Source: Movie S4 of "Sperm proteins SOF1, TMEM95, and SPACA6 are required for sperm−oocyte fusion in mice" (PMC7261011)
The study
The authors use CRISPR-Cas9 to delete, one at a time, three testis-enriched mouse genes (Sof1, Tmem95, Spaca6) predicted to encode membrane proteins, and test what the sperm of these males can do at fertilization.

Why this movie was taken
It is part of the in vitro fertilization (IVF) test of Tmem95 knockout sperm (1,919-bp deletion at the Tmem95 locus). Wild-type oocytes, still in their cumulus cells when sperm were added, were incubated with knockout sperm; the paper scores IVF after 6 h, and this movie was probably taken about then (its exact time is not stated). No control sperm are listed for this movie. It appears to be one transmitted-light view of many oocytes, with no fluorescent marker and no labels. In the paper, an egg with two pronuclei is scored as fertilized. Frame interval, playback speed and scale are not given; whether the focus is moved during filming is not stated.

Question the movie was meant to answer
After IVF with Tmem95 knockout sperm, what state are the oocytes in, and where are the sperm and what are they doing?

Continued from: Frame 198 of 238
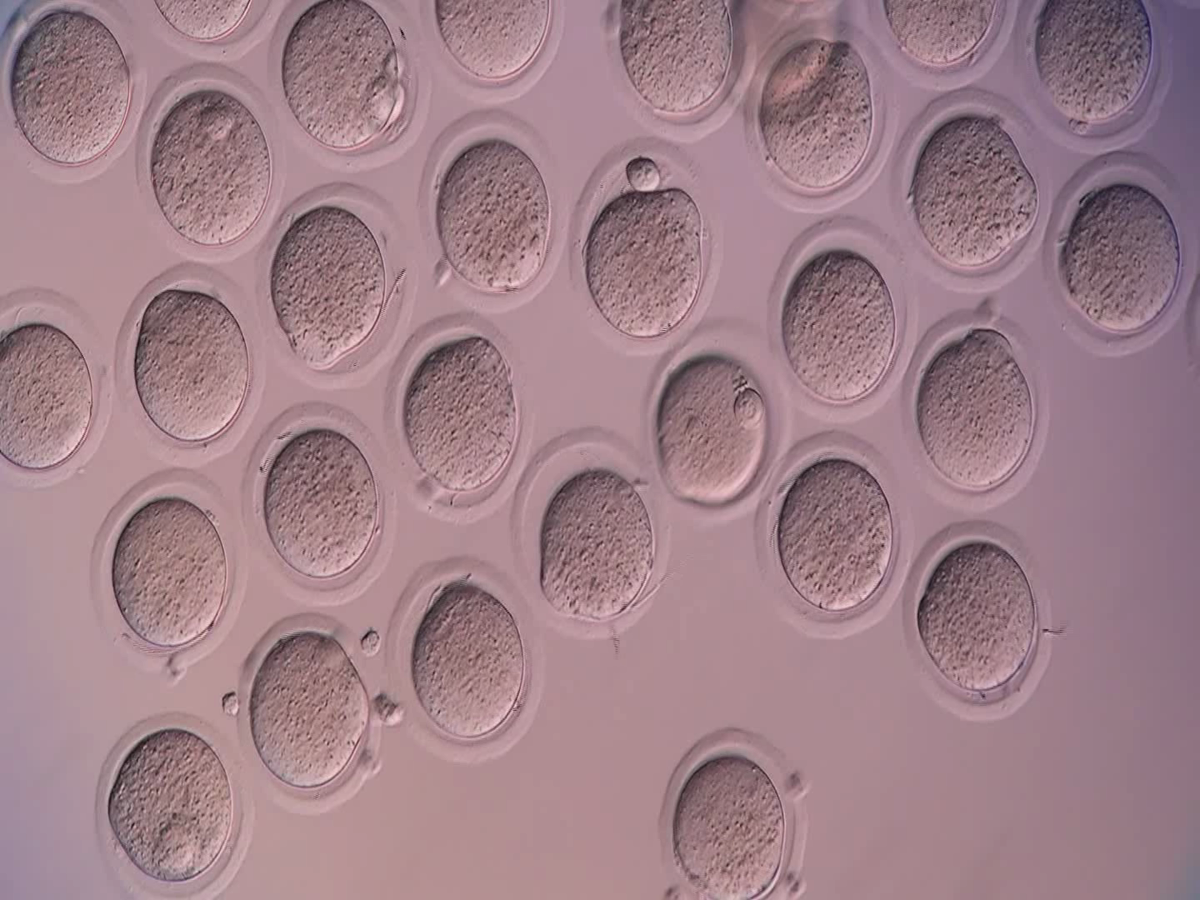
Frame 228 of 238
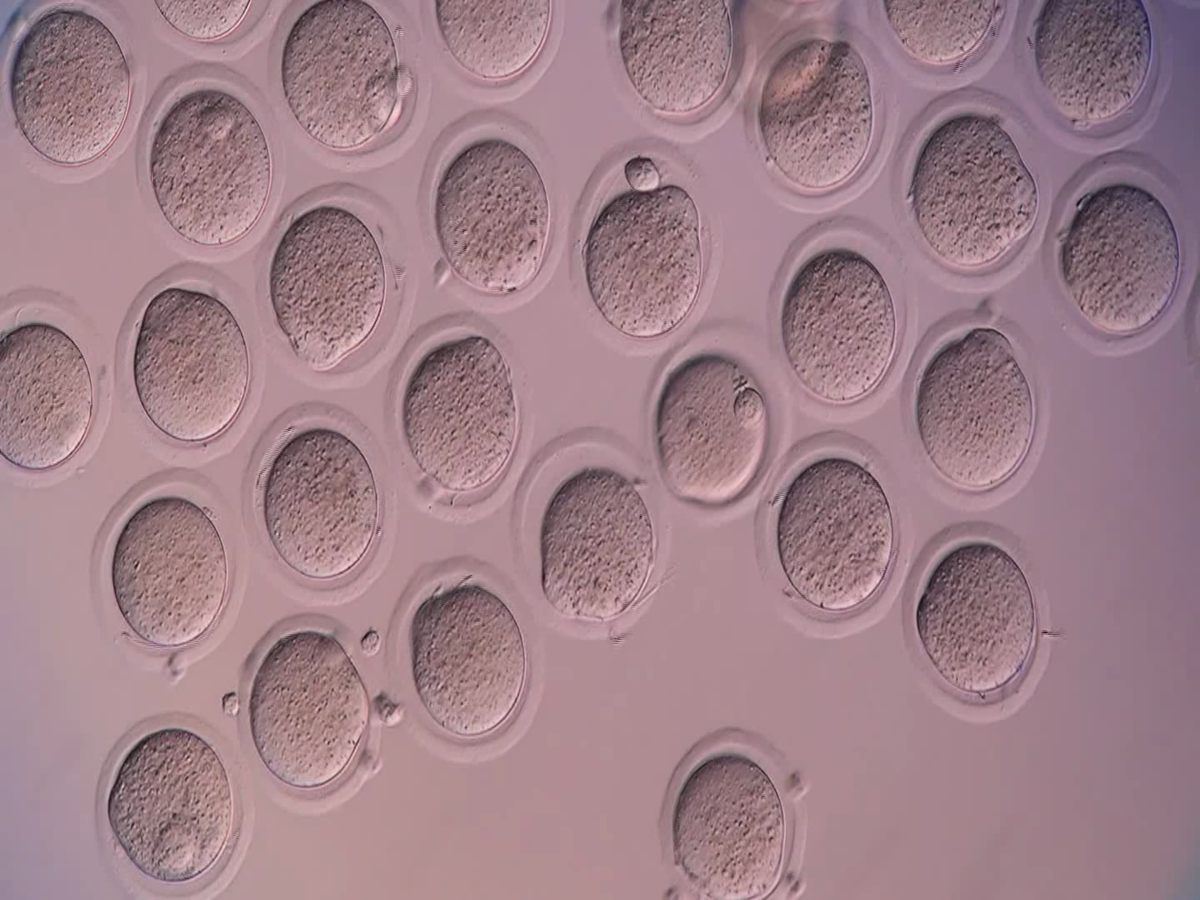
The knockout sperm are still motile near the end of the movie, and the lower-left egg turns faster than before, by about 41 degrees, but no egg shows a sign of fertilization. Its smooth bulge, probably the cortex over the metaphase II spindle, comes round toward the opposite side of the cell from where it began. The tails above it keep changing angle from fixed places at the zona, the better case for motile, unfused sperm inside.

The tail below the central egg extends, curls up, extends again and curls once more about a fixed base, so dynein is still working in a sperm held at the zona. Filaments at the lower right of the same egg slant outward across the zona, so those sperm are probably in or on the coat.

At an egg at the top of the group, a round body snaps into profile between membrane and zona within a frame or two, beside a moving sperm. Extrusion of a polar body should be slower, so this is probably an existing polar body that was knocked or flipped. The lowest egg on the left keeps a single clear area, seen since the start and unchanged; it is not evidence of fertilization. No egg cleaves or gains a clear pronuclear pair.

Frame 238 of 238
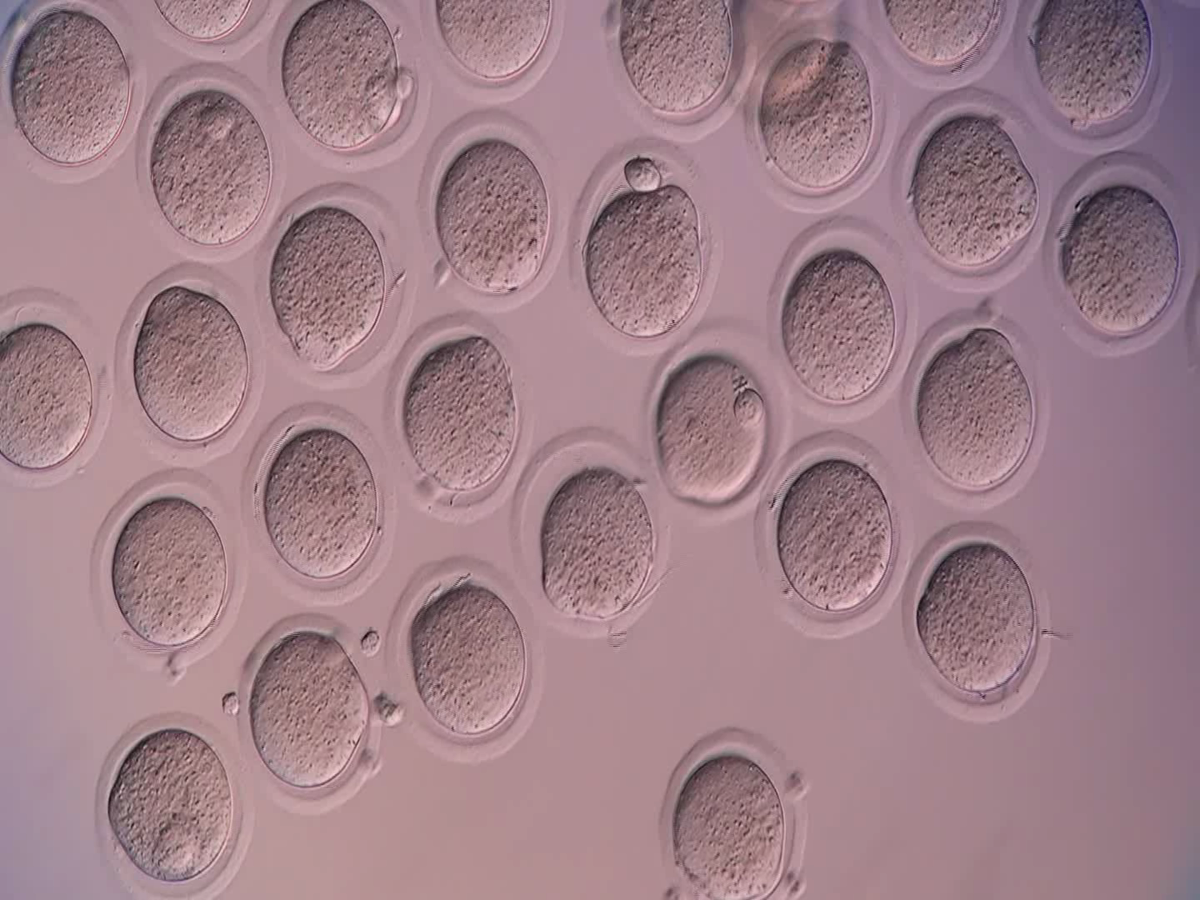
Knockout sperm beat to the end of the movie, and no egg visibly activates. The tail below the central egg opens from a tight curl into a wider hook at the same base. The tail outside the zona near the edge of the group re-extends, and filaments across the lower-right zona of the central egg change curvature. At its lower-left neighbour, short profiles under the zona change angle slightly while the egg completes almost half a turn, about 174 degrees since the first frame. Beside an egg further up and left, a slanted filament again stands out inside the zona.

Sperm lacking TMEM95 can therefore beat and reach the zona, and very probably cross it, because many eggs have been turned inside coats that did not move. The absence of clear pronuclear pairs, with motile sperm beneath the zona, fits a failure at the egg membrane. In other work, Tmem95-null sperm bind zona-free eggs as often as wild-type sperm but do not fuse [PMC7295574]. This movie cannot resolve that step; dye-transfer fusion assays and head-binding counts would.

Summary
A mouse sperm must cross the cumulus and zona pellucida, then bind and fuse with the egg membrane. Fusion normally restarts meiosis, leads to two pronuclei and limits further sperm entry. Here, wild-type eggs face sperm lacking TMEM95. No real times are given, so only frame order is known.

At frame 1 the eggs are uncleaved and mostly free of cumulus, without clear pronuclear pairs. Smooth bulges on several probably mark the metaphase II spindle. From frames 1 to 238, a sperm tail held at the zona below the central egg repeatedly bends and re-extends, so its dynein motors still work. Tails also beat inside the zonae of several eggs from the start. Throughout the movie, 12 of 22 eggs that could be followed turn by 7 degrees or more inside stationary zonae, and the central egg rocks one way and back. The egg to its lower left makes almost half a turn (about 174 degrees). At frames 203–205 a round body, probably an existing polar body, flips into profile beside an egg at the top of the group. No egg cleaves, gains a clear pronuclear pair or visibly takes up a sperm.

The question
The movie answers partly. The eggs are intact and uncleaved, with no convincing pronuclear pairs, so they look unfertilized (frames 1 and 238). One focal plane could hide pronuclei, and the exact time after insemination is unknown. Some knockout sperm sit on or in the zona, with tails beating about fixed bases (frames 61, 198 and 238). Others beat beneath it, best seen at the egg at the top of the group (frames 1–111) and the one to the lower left of the central egg (frames 61–238). Because the cells turn and their coats do not, the push probably comes from inside the zona. These sperm can therefore move, reach the zona and very probably cross it without TMEM95. A block at the membrane is likely, but the movie cannot separate failed binding from failed fusion, and lists no control. In other work, Tmem95-null sperm bind the egg membrane but do not fuse [PMC7295574, PMC9546558].

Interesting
1. Eggs turn inside their zonae from the first frames to the last, eight counterclockwise and four clockwise. Known egg spinning by sperm moves the whole egg with its zona [PMC5335560]; here only the cell turns. At the lower-left egg, two tails keep fixed places at the zona while the membrane slides past, so those heads are probably not stuck to one patch of it. I am confident of turning, moderately sure that sperm drive it, and unsure whether adhesion is needed. Immobilizing sperm, and comparing sperm that cannot bind the membrane, would test this.

2. Moving tails beneath the zona are unevenly distributed. Several motionless eggs show none, yet the egg at the top of the group has a vigorous tail and does not turn. Sperm number, their angle to the membrane or the width of the perivitelline space may decide this. Confidence is low. Z-stacks with labeled sperm heads, plus ZP2 cleavage and JUNO staining, would also show whether entry blocks are absent.

3. The smoother egg beside the central one keeps a faint round spot and a sharp-edged rounded inclusion throughout. Its rim is blurred while its surface is sharp, so it probably lies at another height, with a polar body seen against it; spontaneous activation or degeneration is less likely. Confidence is moderate. DNA and spindle staining, with sperm-free controls, would distinguish these.

